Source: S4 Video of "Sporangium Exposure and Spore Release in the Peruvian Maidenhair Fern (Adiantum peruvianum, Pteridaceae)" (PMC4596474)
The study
The authors examine how the fern Adiantum peruvianum exposes its sporangia and releases its spores. Sporangia sit on the underside (abaxial side) of small curved flaps at the pinnule margin, called false indusia. The authors film these flaps and the sporangia at several time scales and study their anatomy.

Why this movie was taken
It is a close-up of the adaxial surface of one false indusium while it loses water, to accompany the whole-flap recordings and tissue sections. The adaxial layer is a single row of large, upright tubular cells, so their outer walls are seen here from above. No fluorescent marker is described; the colours appear to be those of the tissue and the lighting. Single view, time-lapse at 2 frames per minute, 34 frames, so about 16.5 min if no frames were dropped. No clock or scale bar is visible in the frames supplied. The exact humidity, temperature and mounting for this recording are not stated.

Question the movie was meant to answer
What, if anything, changes in the surface cells and their outer walls as the false indusium dries?

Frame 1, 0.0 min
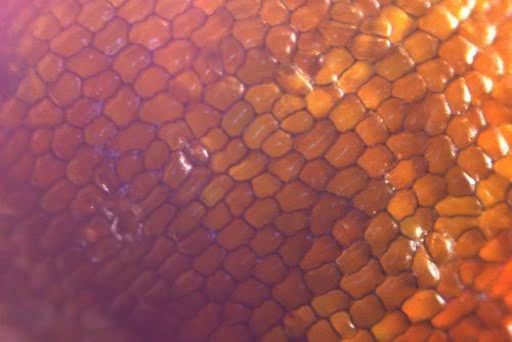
The false indusium is a curved flap of the pinnule margin, carrying sporangia on its underside. Its adaxial layer is a single sheet of upright tubular cells, and here we look down on their outer walls. Such a layer can probably act as a passive hydraulic actuator: as water leaves, cell volume falls and cohesion of the remaining water pulls the thinner or more flexible walls inward. If the adaxial layer then shortens more than the tissue beneath, the flap should bend back and expose the sporangia, with no need for living motor activity. The movie tests the cell-scale part of this idea: whether outer walls sink, fold or narrow as the flap dries.

At the start, most cells look well filled. They form a closed mosaic of polygons without gaps, and many outer walls seem to bulge gently, with smooth, glossy faces meeting at darker grooves where neighbours join. The one-sided highlights on many cells fit domed walls, though wet cuticle would also shine. A few cells carry faint central streaks, perhaps shallow creases or simply reflections, so some water loss may already have begun. Widespread collapse is not evident, making this a useful baseline.

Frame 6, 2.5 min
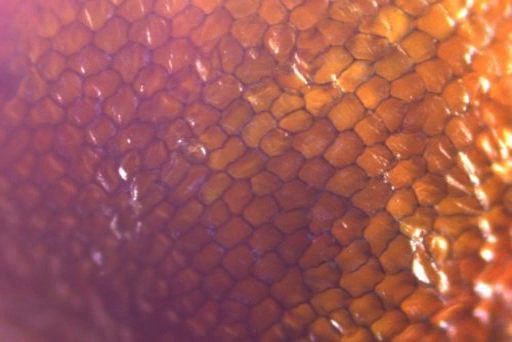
The outer walls have begun to buckle, cell by cell, as the adaxial cells probably lose water. Smooth faces gain fine wrinkles and narrow, streaked glints, first in scattered patches on both flanks and then, by 2 to 2.5 min, in many cells between them. In some cells the bright face leaves the end facing the brighter margin and breaks into a streak across the middle, or moves to the opposite slope, as expected if a dome flattens or sinks. Tilting of the flap could also move reflections, but neighbours change at different times while the mosaic shifts by less than a tenth of a cell width, so local wall deformation is the better reading.

The polygon outlines persist without gaps or clear narrowing. So far the outer wall seems to yield before the side walls move, probably because it is the more flexible and is pulled in by water under tension as cell volume falls. Many central cells remain fairly smooth, so drying or wall stiffness is uneven. The central streaks seen at the start fade instead of deepening, so they were probably reflections, not early creases.

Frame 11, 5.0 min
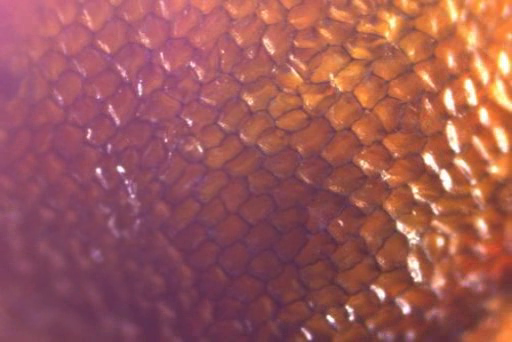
The adaxial cells' outer walls are now very probably turning from domes into hollows, as expected if continuing water loss pulls each wall inward. At the start most clear glints on the far flank and many on the brighter flank sat at the cell end facing the brighter margin; by about 3 to 4 min most far-flank and central cells that glint do so at the opposite end, and the brighter flank follows less completely by 5 min. The switch is made cell by cell: the first glint fades, a streak crosses the face, and within about a minute a broad, smooth glint opens on the far slope. A few cells briefly shine on both slopes at once. A tilting sheet would slide the glint on each dome together with its neighbours', so it does not readily explain switches at different times in adjacent cells, although depth itself is not measured.

The sheet itself has barely begun to move. Cells from the centre to the brighter flank creep together by about a tenth of a cell width toward the far flank, which hardly shifts; near the lower margin the cells move about twice as far and draw roughly 5% closer, so slight shortening or bending starts there. Cells stay joined, with some outlines more wavy, perhaps because side walls are starting to yield. The shaded central cells change least.

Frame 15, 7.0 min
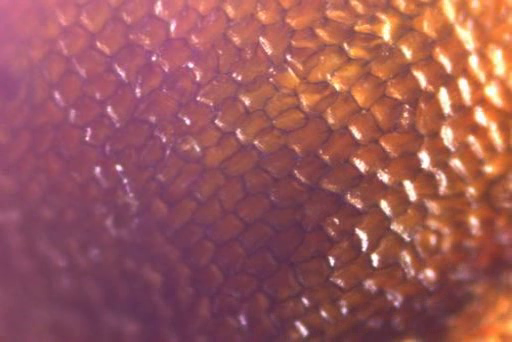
The false indusium is now changing shape as a sheet, beyond the sinking of single walls. On the brighter flank, the glints pass inward from one row of adaxial cells to the next: between 5.5 and 6 min several cells closer to the centre gain a compact glint at the end away from the brighter margin, which strengthens to 7 min, while some cells farther out dim. Sinking of each wall can explain which end of a cell shines, but would not readily explain this handover between rows. A slope travelling inward, as the flap bends or tilts, explains it better.

Movement speeds up. Cells near the lower margin, which crept about a twentieth of a cell width per half minute at 4.5 to 5 min, cover about a tenth by 6.5 to 7 min, while the centre follows more slowly and the far flank hardly moves. This uneven displacement favours shortening or bending over simple drift. Nearest the lower margin the cells now stand roughly 12% closer than at the start along the direction of movement; through most of the centre the change is 4% or less. That is probably partly true narrowing as the cells lose water, but a sheet tilting away would look the same. The mosaic stays unbroken.

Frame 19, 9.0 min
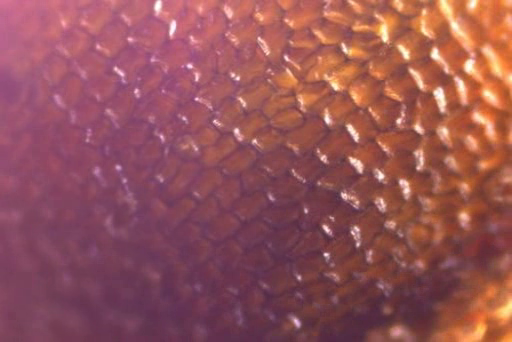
The adaxial layer keeps contracting or bending as a sheet, and the shaded central cells, the least changed until now, are joining in. The handover of glints continues: several cells in the lower centre gain compact glints by 9 min, while those nearer the brighter margin fade. This extends the inward-travelling slope, although local wall sagging may contribute.

Cells on the brighter flank and at the lower edge creep steadily inward while most on the far flank stay nearly in place. Near the lower margin neighbours now stand about 20% closer than at the start along the direction of movement, and in the lower centre about 8%, with almost no change at right angles to it. Real narrowing is plausible, but a sheet tilting away would also foreshorten the cells in one direction. Pale, blurred tissue comes into view beyond a dark band at the lower edge. It travels in the same direction as the nearby cells and at least as fast, so it is probably attached to the flap, perhaps its pale rim, carried in as the flap curls; I cannot identify sporangia there.

The mosaic stays joined and there is no abrupt jump, consistent with gradual water loss: volume decrease probably now draws flexible side walls together as well as deforming outer walls.

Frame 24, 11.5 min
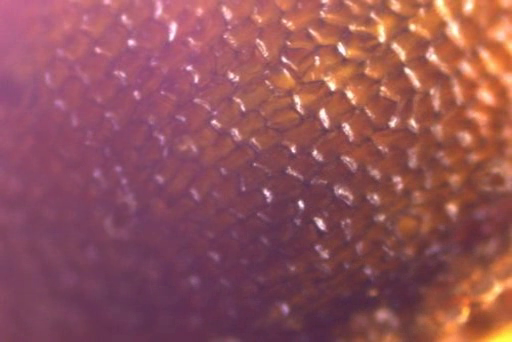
The adaxial layer keeps shortening or bending, and the deformation is spread across the sheet in a gradient rather than concentrated at one hinge. Within these 2.5 minutes cells draw about 10% closer in the lower and brighter regions along the direction of movement, but only about 3% in the centre and upper part. That gradient is expected if many cells each narrow a little as they lose water, most where drying or bending is furthest advanced, though a tilting surface could also produce it.

The sheet now converges from both sides. Cells near the brighter and lower margins move inward, the central cells slow almost to a stop, and upper cells of the far flank creep the opposite way by about a tenth of a cell width. Convergence rules out simple drift of the whole flap.

Out-of-plane movement is also better supported, because cells near the lower margin and in the shaded lower centre lose their sharp outlines as they leave focus. The glint handover reaches farther inward: central cells brighten at one end as several nearer the margin dim.

Motion is steady, without a snap or tearing of the mosaic, so gradual water loss is probably still driving it. The outer walls look uneven, but their sagging depth cannot be read from above.

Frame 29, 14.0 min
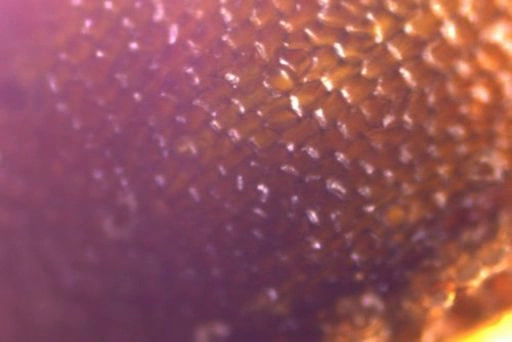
The adaxial layer keeps drawing in from both sides, and the centre now contracts more strongly: its cells come about 7% closer along the direction of movement in these 2.5 minutes, against about 3% in the previous interval. Upper cells of the far flank creep farther toward the centre, while those near the lower and brighter margins still travel farthest the opposite way. Many cells each narrowing a little as they lose water would produce this, and foreshortening of a curling sheet probably adds to it.

Curling is still under way, because previously crisp central outlines soften as cells leave focus, and lower central cells gain compact glints while several nearer the margin dim. With reflections changing this way, I cannot say whether outer walls sank further.

The pale tissue beyond the lower edge keeps moving together with the neighbouring cells, in the same direction and at nearly the same speed, as a continuous rim would. The pace at the lower margin stays steady, at a little over a tenth of a cell width per half minute, while cells farther in speed up. Drying has therefore not visibly levelled off.

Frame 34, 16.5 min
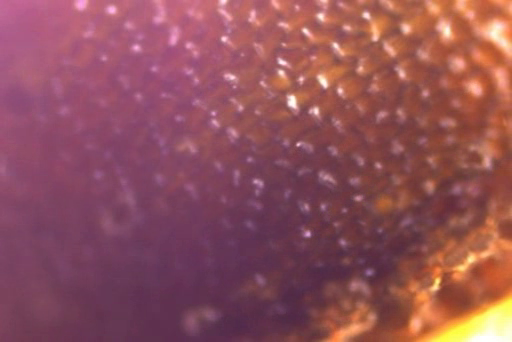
The adaxial layer is still contracting and curling when the recording ends, so the flap has not visibly reached a dry resting shape. Cells near the lower margin again travel farthest inward, by similar steps each half minute. Upper and far-flank cells creep the opposite way, while a patch between the centre and the far flank stays almost still. Flank to flank, the cells end roughly 5% closer together than at 14 min; locally the approach ranges from about 4% in the upper part to 8 to 12% in the centre and lower parts.

Over the whole recording the shortening is strongly directional. Along the line of movement cells end about 20% closer in the centre and about 40% closer near the lower margin, but only about 6% closer at right angles to it. Foreshortening alone would need the lower margin to tilt by roughly 55 degrees, so curling probably accounts for much of this, with narrowing of cells adding to it.

Even central outlines now soften and many glints dim with no clear new handover inward, so the sheet is probably still moving out of focus. Outer-wall depth therefore cannot be judged here.

Taken together, the movie shows outer walls deforming first, very probably from domes to hollows, then sustained inward movement of an apparently unbroken sheet. This supports passive, water-driven bending, but cannot measure wall depth or fully separate cell narrowing from curvature; tissue sections are needed for that.

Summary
The false indusium probably bends as a passive hydraulic actuator. Its adaxial cells lose water, cohesion draws their flexible walls inward, and a layer that shortens more than the tissue beneath would lift the flap off the sporangia.

At 0 min most outer walls looked full, smooth and gently domed. By 2 to 2.5 min they wrinkled cell by cell, first on both flanks, while cell positions barely changed. By 3 to 5 min the glint in most reflective cells of the far flank and centre had switched to the opposite end, with the brighter flank following less completely, as expected when domes become hollows. Sheet movement then sped up, most of all near the lower margin, from about 4 to 6.5 min. From 5.5 to 11.5 min glints passed inward from row to row, as expected if a slope travels across a bending sheet. By 9 to 11.5 min the far flank also crept inward, so both sides converged on a nearly still patch. By 16.5 min cells stood about 20% closer in the centre and 40% closer near the lower margin along the line of movement, but only about 6% closer across it. The mosaic stayed joined, without a visible snap, and movement had not levelled off.

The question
The movie answers this largely for the outer walls and partly for the layer. The outer walls do not stay smooth: compare 0 min with 2.5 and 5 min, when they wrinkle and their glints change ends before much sheet movement. Neighbours switch at different times, each within about a minute, and a few cells shine on both slopes at once. Local inward sagging, dome to hollow, is therefore very likely; tilt of a domed sheet fits this poorly. Depth is not measured, and later curling and defocus hide it. The layer also shortens or curls as a continuous sheet, from the 9, 11.5 and 16.5 min frames. Cell narrowing is plausible but mixed with foreshortening. Water content was not measured, so drying as the cause rests on the stated set-up. The study's whole-flap recording at one frame per minute supports the timescale: one mature flap starts to lift at one end after about 10 to 17 min and is widely everted by about an hour.

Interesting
1. Neighbouring outer walls buckle at different times, and shaded central cells lag. Wall thickness, cuticle, water content or lamp heating may differ. Timing differences are fairly certain, the cause is not. Diffuse lighting, controlled humidity and sections of mapped early and late cells would test it. Walls that fold without breaking continuity are also known from drying resurrection plants (PMC7550295).

2. Shortening is strongly directional: by 9 to 11.5 min many central cells look elongated, with long axes roughly across the direction in which the lower margin moves. This is certain in projection. Curling foreshortens cells in just this way, so directional contraction of the cells themselves, perhaps through side-wall structure or cellulose orientation, has low to moderate confidence. Three-dimensional imaging of restrained and free flaps, plus polarised light, would separate these.

3. Sheet movement is spread out and gradual, although single walls switch within about a minute. In the fern annulus, by contrast, cavitation is known to trigger a rapid snap. Adaxial cells may bend without cavitating together. I am confident no large rebound persists between frames, but single events under 30 s could be missed. High-speed imaging with acoustic detection, then rewetting, would test cavitation and reversibility.

